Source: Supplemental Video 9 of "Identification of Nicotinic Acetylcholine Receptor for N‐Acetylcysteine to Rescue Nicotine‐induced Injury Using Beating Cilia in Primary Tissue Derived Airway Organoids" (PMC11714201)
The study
The authors grow organoids from human bronchial tissue. Cilia are on the outer surface and can move the whole organoid. They expose organoids to cigarette smoke, cigarette condensate or nicotine, with or without the drug NAC, and measure ciliary beating.

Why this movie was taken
It appears to be the drug-safety test, with NAC alone in RPMI-1640 plus 10% serum. The file's caption and NAC-only labels fit this, but a similar NAC dose series with cigarette condensate (Video 8) cannot be fully excluded. Label-free bright-field, no fluorescent marker. Twelve panels: rows are NAC 10, 1 and 0 mM (top to bottom); columns are 0, 3, 6 and 9 h (left to right). Each panel is a short clip, and all play together. The methods describe 10 s recordings, but playback speed is not given. Tilting panel edges with black corners probably come from software aligning images to the first frame. Scale bar 50 µm.

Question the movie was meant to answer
Does NAC affect ciliary beating in organoids, and does this depend on dose or time?

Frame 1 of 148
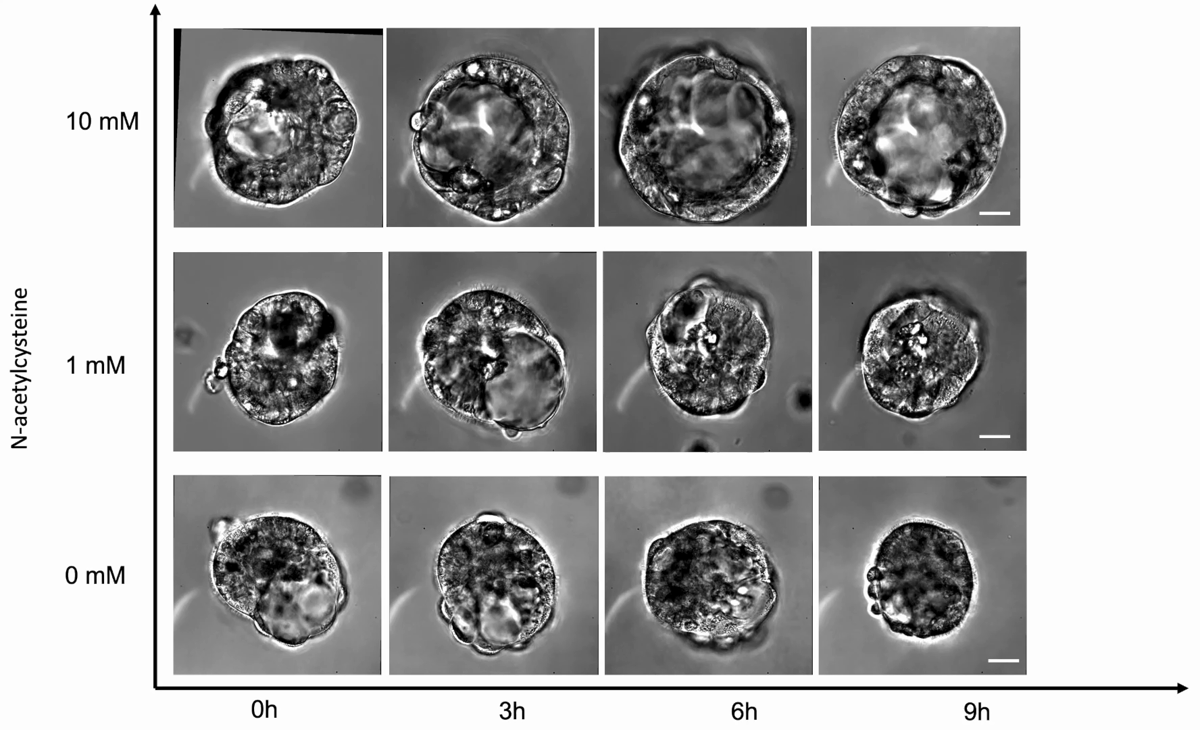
Each panel holds a human bronchial organoid, an epithelial ball with its apical surface facing the medium. Multiciliated cells normally share such epithelium with secretory and basal cells. In each motile cilium, dynein motors burn ATP to slide microtubule doublets and bend the shaft. Against a free-floating ball, the beat both stirs the medium and pushes back on the tissue, so an organoid can rock or spin when its cilia push in a coordinated direction.

The test is whether NAC disturbs that motor. NAC supplies cysteine for glutathione and can reduce disulfide bonds, including those in mucins, so it could protect cilia, loosen mucus or, at high dose, stress cells. Redox state matters to the motor itself: in other human airway cells, a glutathione transferase sits in motile cilia and its loss slows the beat (PMC11385084).

At the start, the organoids look structurally intact at every dose and time. A fine ciliary fringe is clearest on the 1 mM, 3 h organoid, and also lines parts of the 10 mM, 9 h and 0 mM, 9 h balls, so cilia are present at the highest dose and latest time. Several organoids contain pale, probably fluid-filled cavities, largest in 10 mM at 3 to 9 h; a few carry rounded bulges, perhaps blebs or cells being shed. Organoid size already differs at 0 h, and some panels may show different individuals, so I would not credit NAC with these differences. Beating itself cannot be judged from one still.

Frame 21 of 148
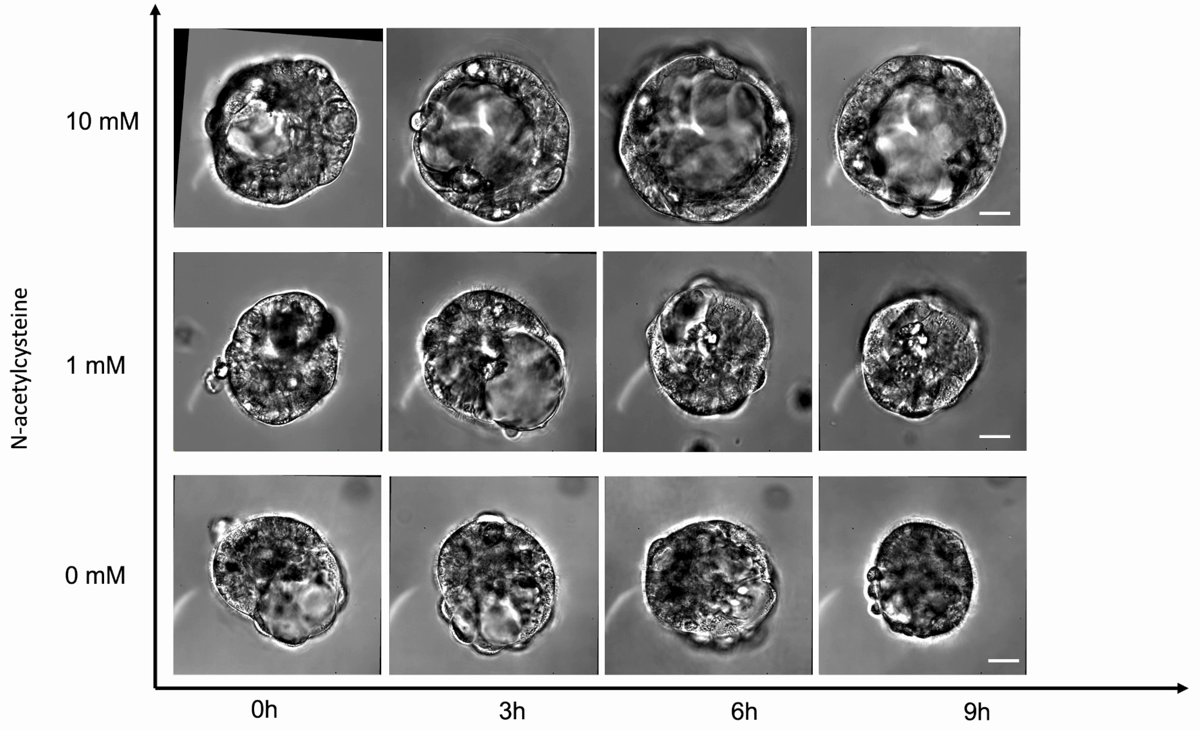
Cilia are beating on all twelve organoids. Bands along the outer border change shape with nearly every new image, while most of the tissue beneath them and the medium beyond hardly change; that is what active strokes on an otherwise steady epithelium should give. The moving bands are patchy, as expected where multiciliated cells alternate with other cell types or leave the focal plane. They occur at 10 mM, 9 h as well as in the untreated control, so NAC has not arrested the dynein motors. Individual strokes are sampled too sparsely to read a frequency.

The 10 mM, 0 h organoid also turns as a rigid body, by about 2°. Its walls and cavities keep their arrangement while the tilted panel edge and a light streak fixed in the field swing round it together, which confirms that the software is holding a turning ball still. Cilia on its outer surface probably supply the torque, because in other apical-out airway organoids their beating propels the whole ball (PMC9089294).

The other organoids turn by about half a degree or less despite beating. Healthy nasal spheroids likewise either spin or beat without spinning (PMC5364668), so stillness does not mean stopped cilia.

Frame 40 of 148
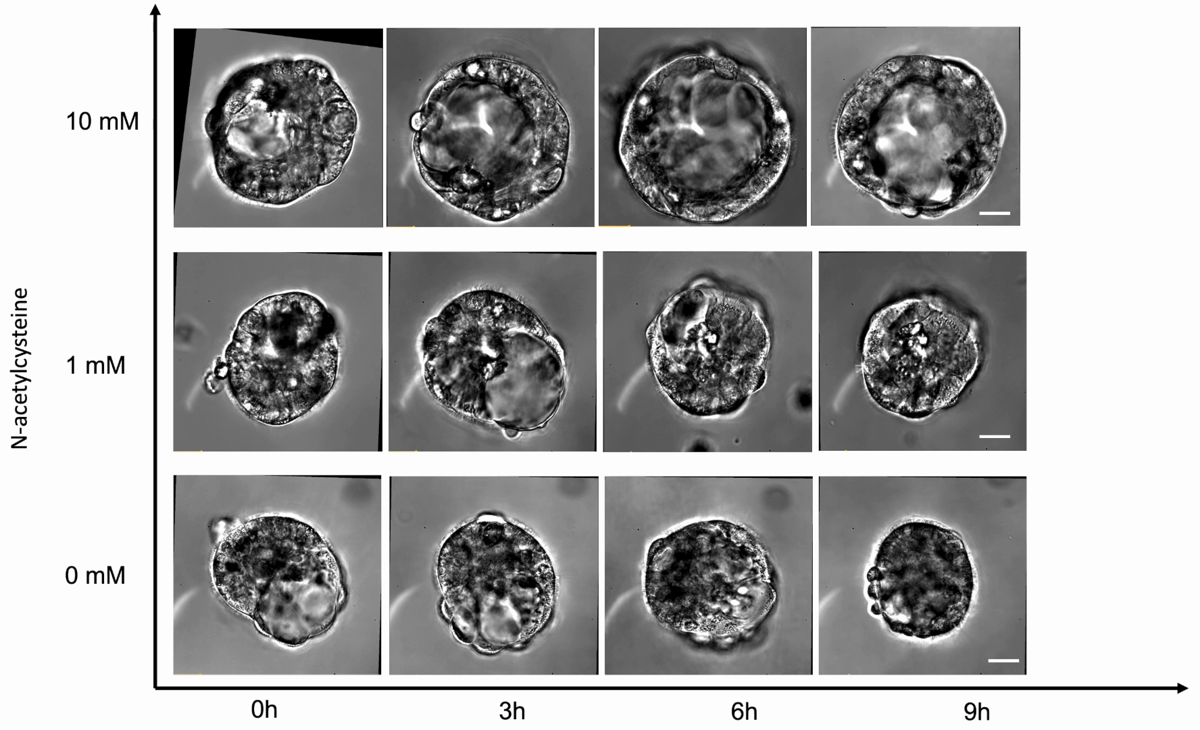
Ciliary beating continues in the same bands on every organoid, at all doses and times. The bands keep their places, which fits fixed patches of multiciliated cells in an intact epithelium rather than debris brushing past.

The 10 mM, 0 h organoid keeps turning in the same direction, by another 2.4°, without a visible pause or reversal. At this scale water's viscosity overwhelms inertia, so an organoid cannot coast: something must push it continuously. An uneven ring of beating cilia is the likeliest source, although steady flow in the medium would look similar. Its cavities and wall cells stay in focus and in the same arrangement, so the turn is mostly about the viewing axis, with little rolling.

The 1 mM, 0 h organoid now turns by about 1.5°, and the 0 mM, 0 h ball by a little under a degree. Net torque probably differs with how many ciliated cells each ball carries and how their strokes are oriented, so a faster turn need not mean faster beating.

The 3–9 h balls turn little while their rims still beat and their borders remain continuous, which gives no sign of acute NAC damage within this clip.

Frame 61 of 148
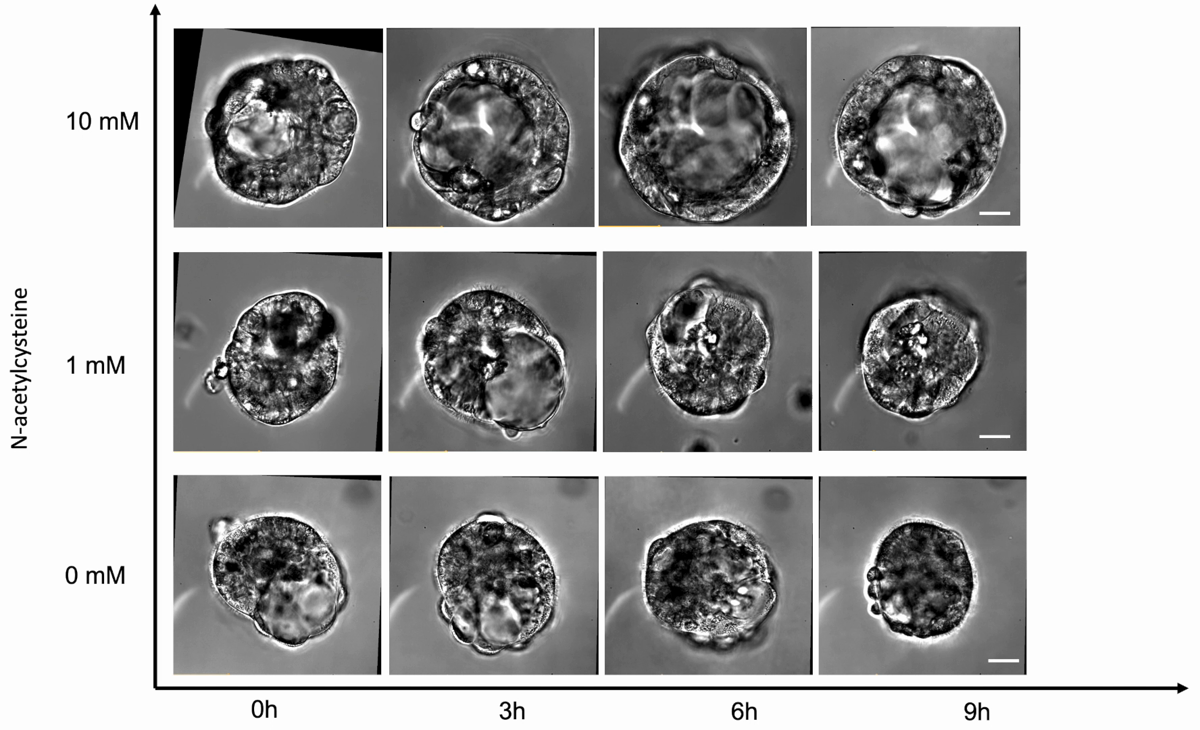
The 10 mM, 0 h organoid keeps turning the same way, by about 1.9°, roughly a quarter slower than over the last interval but without stopping. Because the ball cannot coast, its speed follows the balance of torque and drag from moment to moment. A modest dip needs no loss of beating: the pushes of opposing ciliary patches may cancel a little more, or the ball may graze the dish. The movie does not separate these, and the change is too small and brief to be a drug effect.

The 1 mM and 0 mM, 0 h organoids also turn in the same sense, by about 1–1.5° each. The untreated ball is therefore moving too, so rotation does not depend on NAC.

Ciliary bands keep beating along the borders of all twelve organoids, with about the same amount of movement as before. On the 1 mM, 3 h ball, single tufts can be seen leaning differently from one new image to the next. The 10 mM, 9 h ball beats along part of its rim yet barely turns, which again separates ciliary activity from net rotation.

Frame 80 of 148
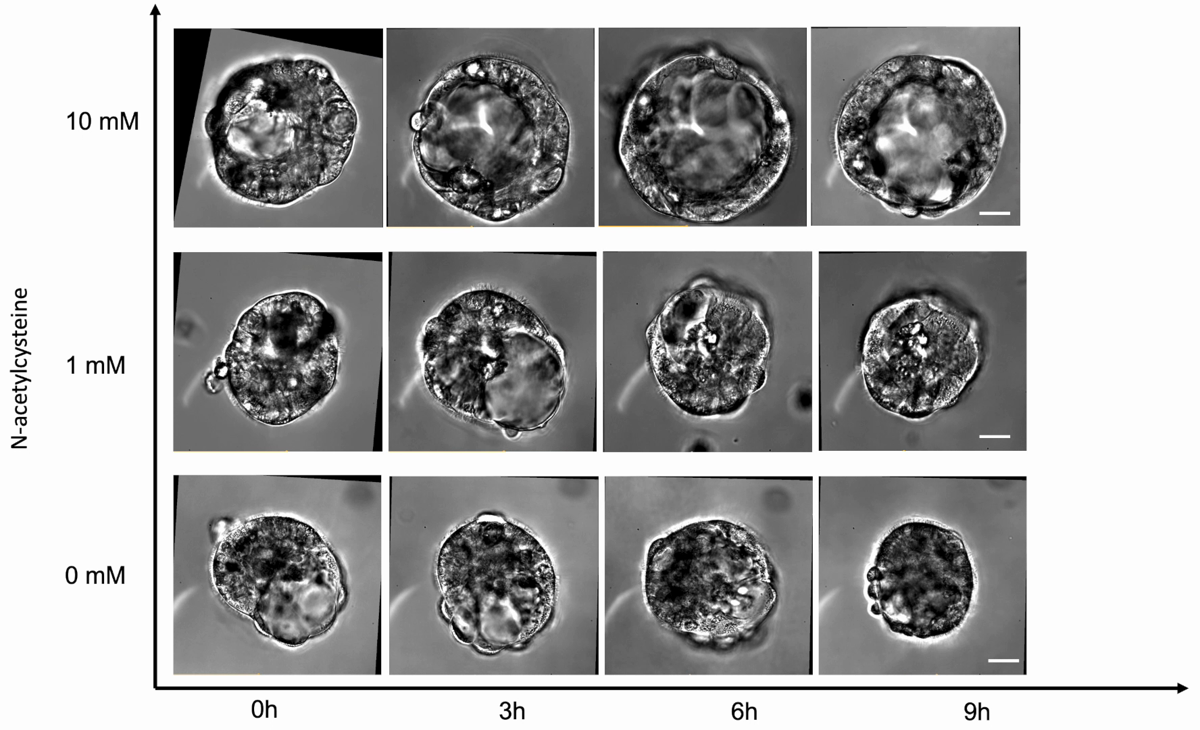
The 10 mM, 0 h organoid turns on in the same direction, by about 2.3°, a little faster than over the last interval. A direction that persists through small changes of speed fits cilia whose strokes have a fixed orientation, since in other multiciliated epithelia basal bodies anchored in the apical cytoskeleton set the stroke direction. The balance of pushes or the drag probably shifted only slightly. Its cavities and wall cells keep their arrangement, so the epithelium carries the thrust without being deformed by it.

The 1 mM, 0 h organoid turns by about 1.5° and the 0 mM, 0 h ball by about 1°, in the same sense. Three 0 h organoids turning the same way could be chance, but a lingering flow after handling remains possible.

The other organoids turn by half a degree or less, with unbroken epithelial borders and ciliary bands that still beat. Their lack of turning therefore cannot be read as arrested beating; probably their patches push against one another, or drag near the dish is too high.

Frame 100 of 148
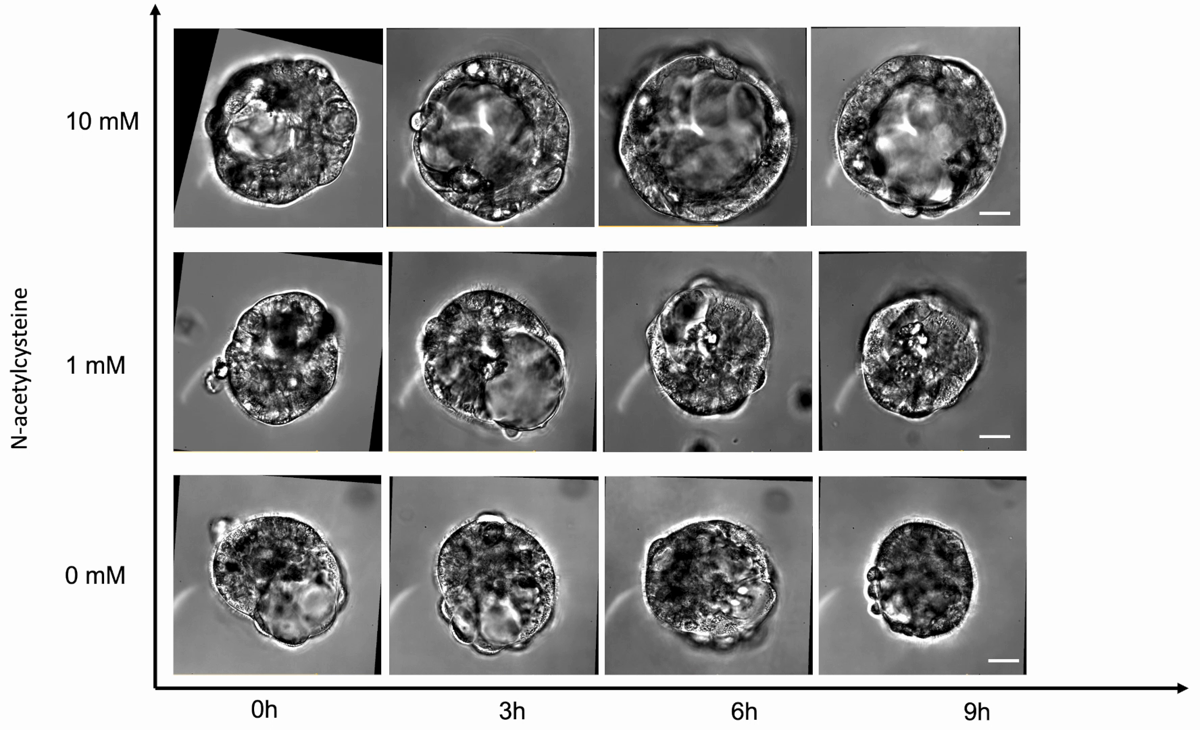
The 10 mM, 0 h organoid turns by about 2.7°, its largest step so far, and the 1 mM, 0 h organoid by about 2° in the same sense. The untreated 0 h ball follows by a little under 1°. In all three, walls and cavities hold their arrangement, as expected of an epithelium whose junctions carry ciliary thrust through the whole ball.

The small cluster of rounded bodies on the 1 mM, 0 h organoid turns with the ball and keeps its place against the border, so these probable blebs or shed cells remain attached and would add drag. Around them, long stretches of the same ball's rim are beating, and a shimmering patch on the face of the ball is probably cilia seen end-on.

The 1 mM, 3 h organoid creeps round by only a few tenths of a degree although its fringe beats as vigorously as before. The 6–9 h balls behave the same way: active bands, intact borders and little net turn. Beating thus persists at every dose, but its rate cannot be read.

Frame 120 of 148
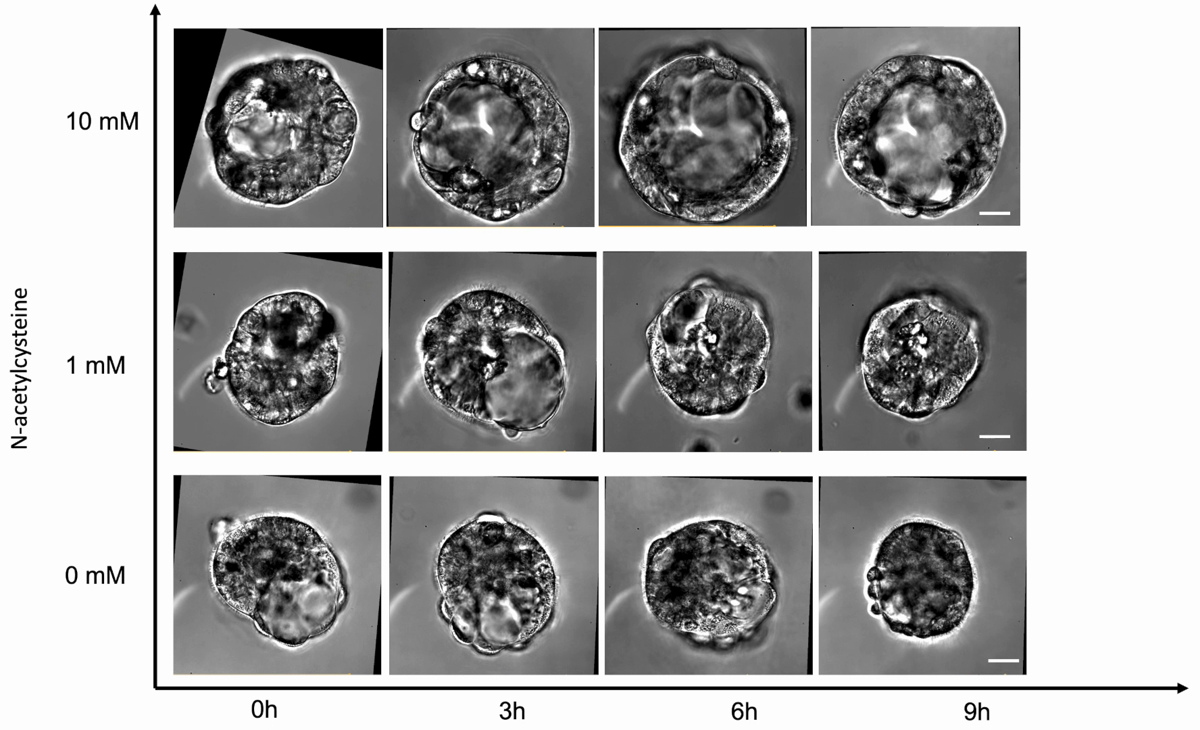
The 10 mM, 0 h organoid keeps turning steadily the same way, about 2° further, to a tilt of roughly 16°. By the scale bar this ball is about 240 µm across, so 2° moves its surface around 4–5 µm. If the clip plays its 10 s in real time, that is a few µm per second, whereas human airway cilia usually move fluid at tens of µm per second or more. The bar may overstate sizes, since the moving fringe then measures about 11 µm against the 6–7 µm usual for human airway cilia, but a smaller ball would make the surface slower still. Most of the thrust is therefore probably cancelled by opposing patches of cilia, or lost to sparse ciliation or drag near the dish. Rotation thus reports the imbalance of beating more than its rate.

The 1 mM, 0 h organoid turns by another 2°, with its rounded bodies still attached, and the 0 mM, 0 h ball by a little over half a degree. The ciliary bands of all twelve organoids go on beating in their established places, so this interval brings no loss of motility at any dose or time.

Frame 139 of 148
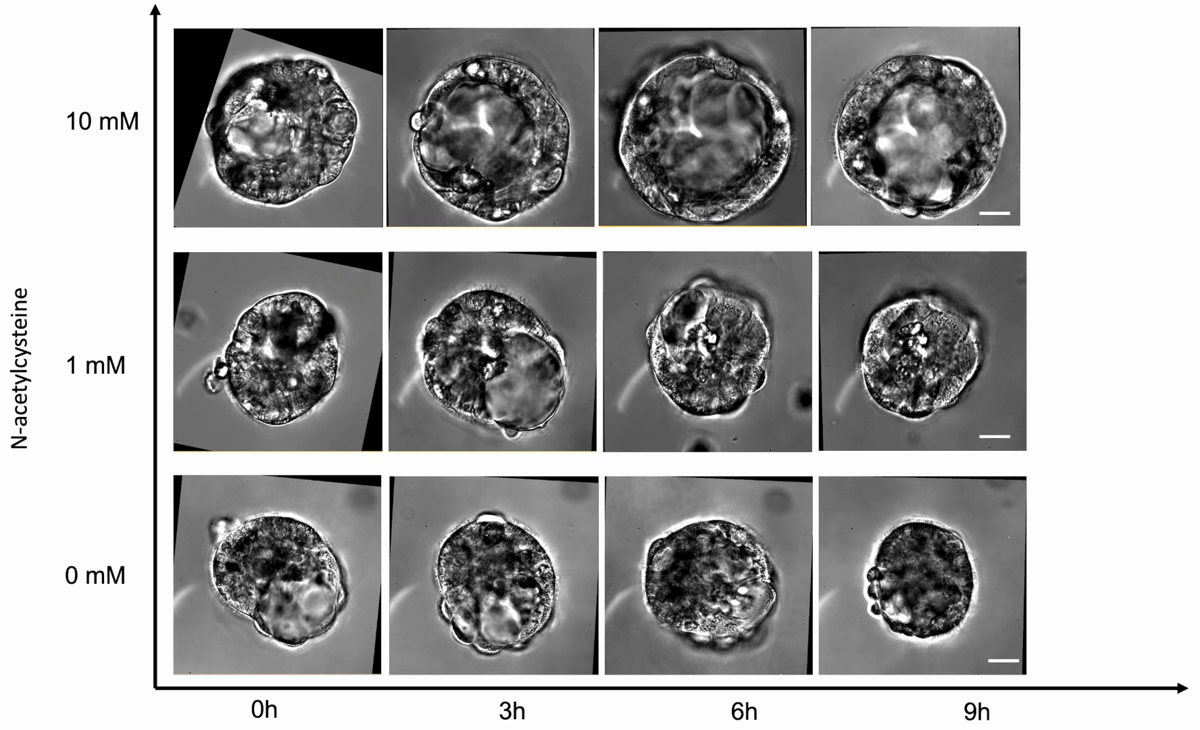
The 10 mM, 0 h organoid keeps turning at an even pace, about 2.3° further, to a tilt of roughly 18°. The 1 mM, 0 h ball now matches it, at about 2.5°, with its rounded bodies still attached. Neither wall deforms as it turns.

The untreated 0 h organoid has reached nearly 6° in the same sense, and slower turns of roughly 2.5–3.5° have built up in the 1 mM, 3 h and the 0 mM, 3 and 6 h balls. Rotation is therefore neither confined to 0 h nor dependent on NAC. A shared direction leaves residual flow possible, but the 10 mM, 6 h ball shows a very small turn the other way, and every ball has beating cilia that could drive it, so ciliary torque remains the simpler explanation.

The rims still beat at 10, 1 and 0 mM through 9 h, including on organoids that hardly turn. This argues against arrest of ciliary motility by NAC, though a modest change in beat frequency or stroke shape would escape notice here.

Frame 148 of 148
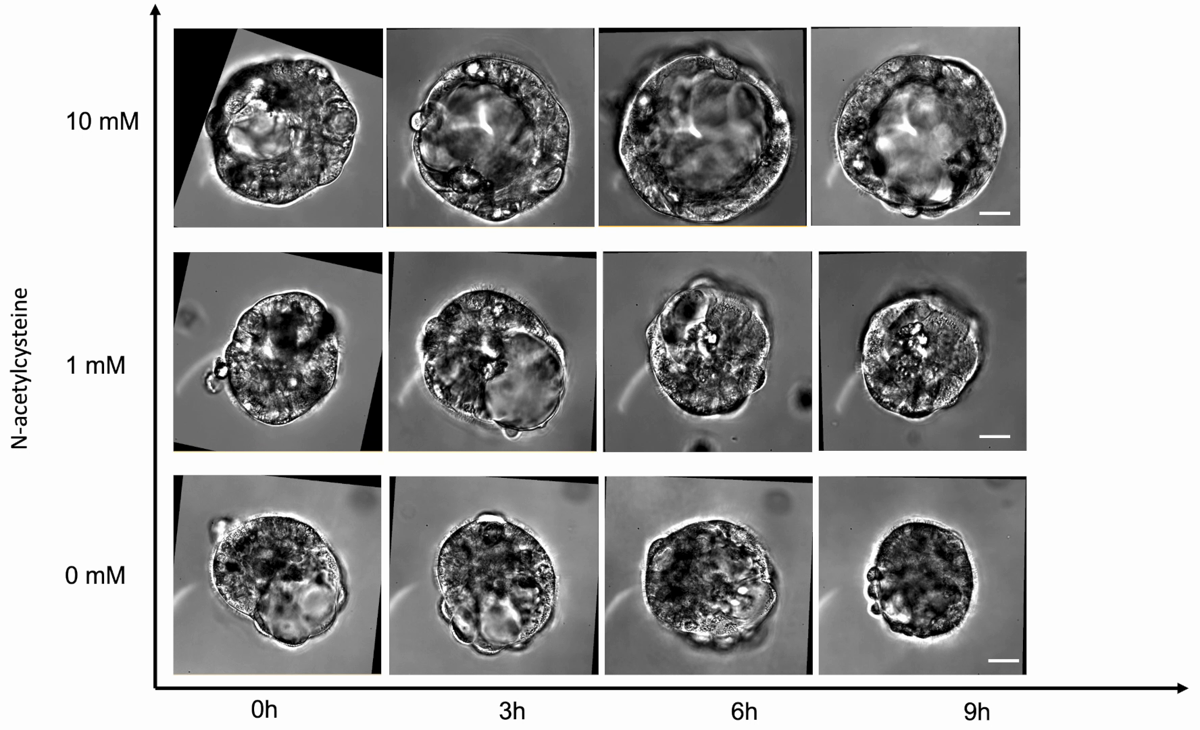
The 10 mM, 0 h organoid turns by about another degree in this short final interval, the same pace as before, and ends near 19° with its walls and cavities unchanged. The 1 mM, 0 h ball follows by roughly half a degree. Neither slows as the clip ends.

Across the whole clip, the 0 h balls turned most, by about 17° at 10 mM, 12° at 1 mM and 6° at 0 mM. The untreated organoids also turned by about 4° at 3 h, 2.6° at 6 h and 1° at 9 h, so turning falls with time even without NAC. Probably later balls meet more drag or their ciliary pushes balance better.

What does not fall away is the beating itself: bands of moving cilia remain on all twelve organoids to the last frame, at about the strength they had at the start. All epithelial borders stay continuous. NAC alone, up to 10 mM and 9 h, therefore neither stops the cilia nor causes obvious gross damage here. Whether it alters beat frequency or the share of active cells needs measurement.

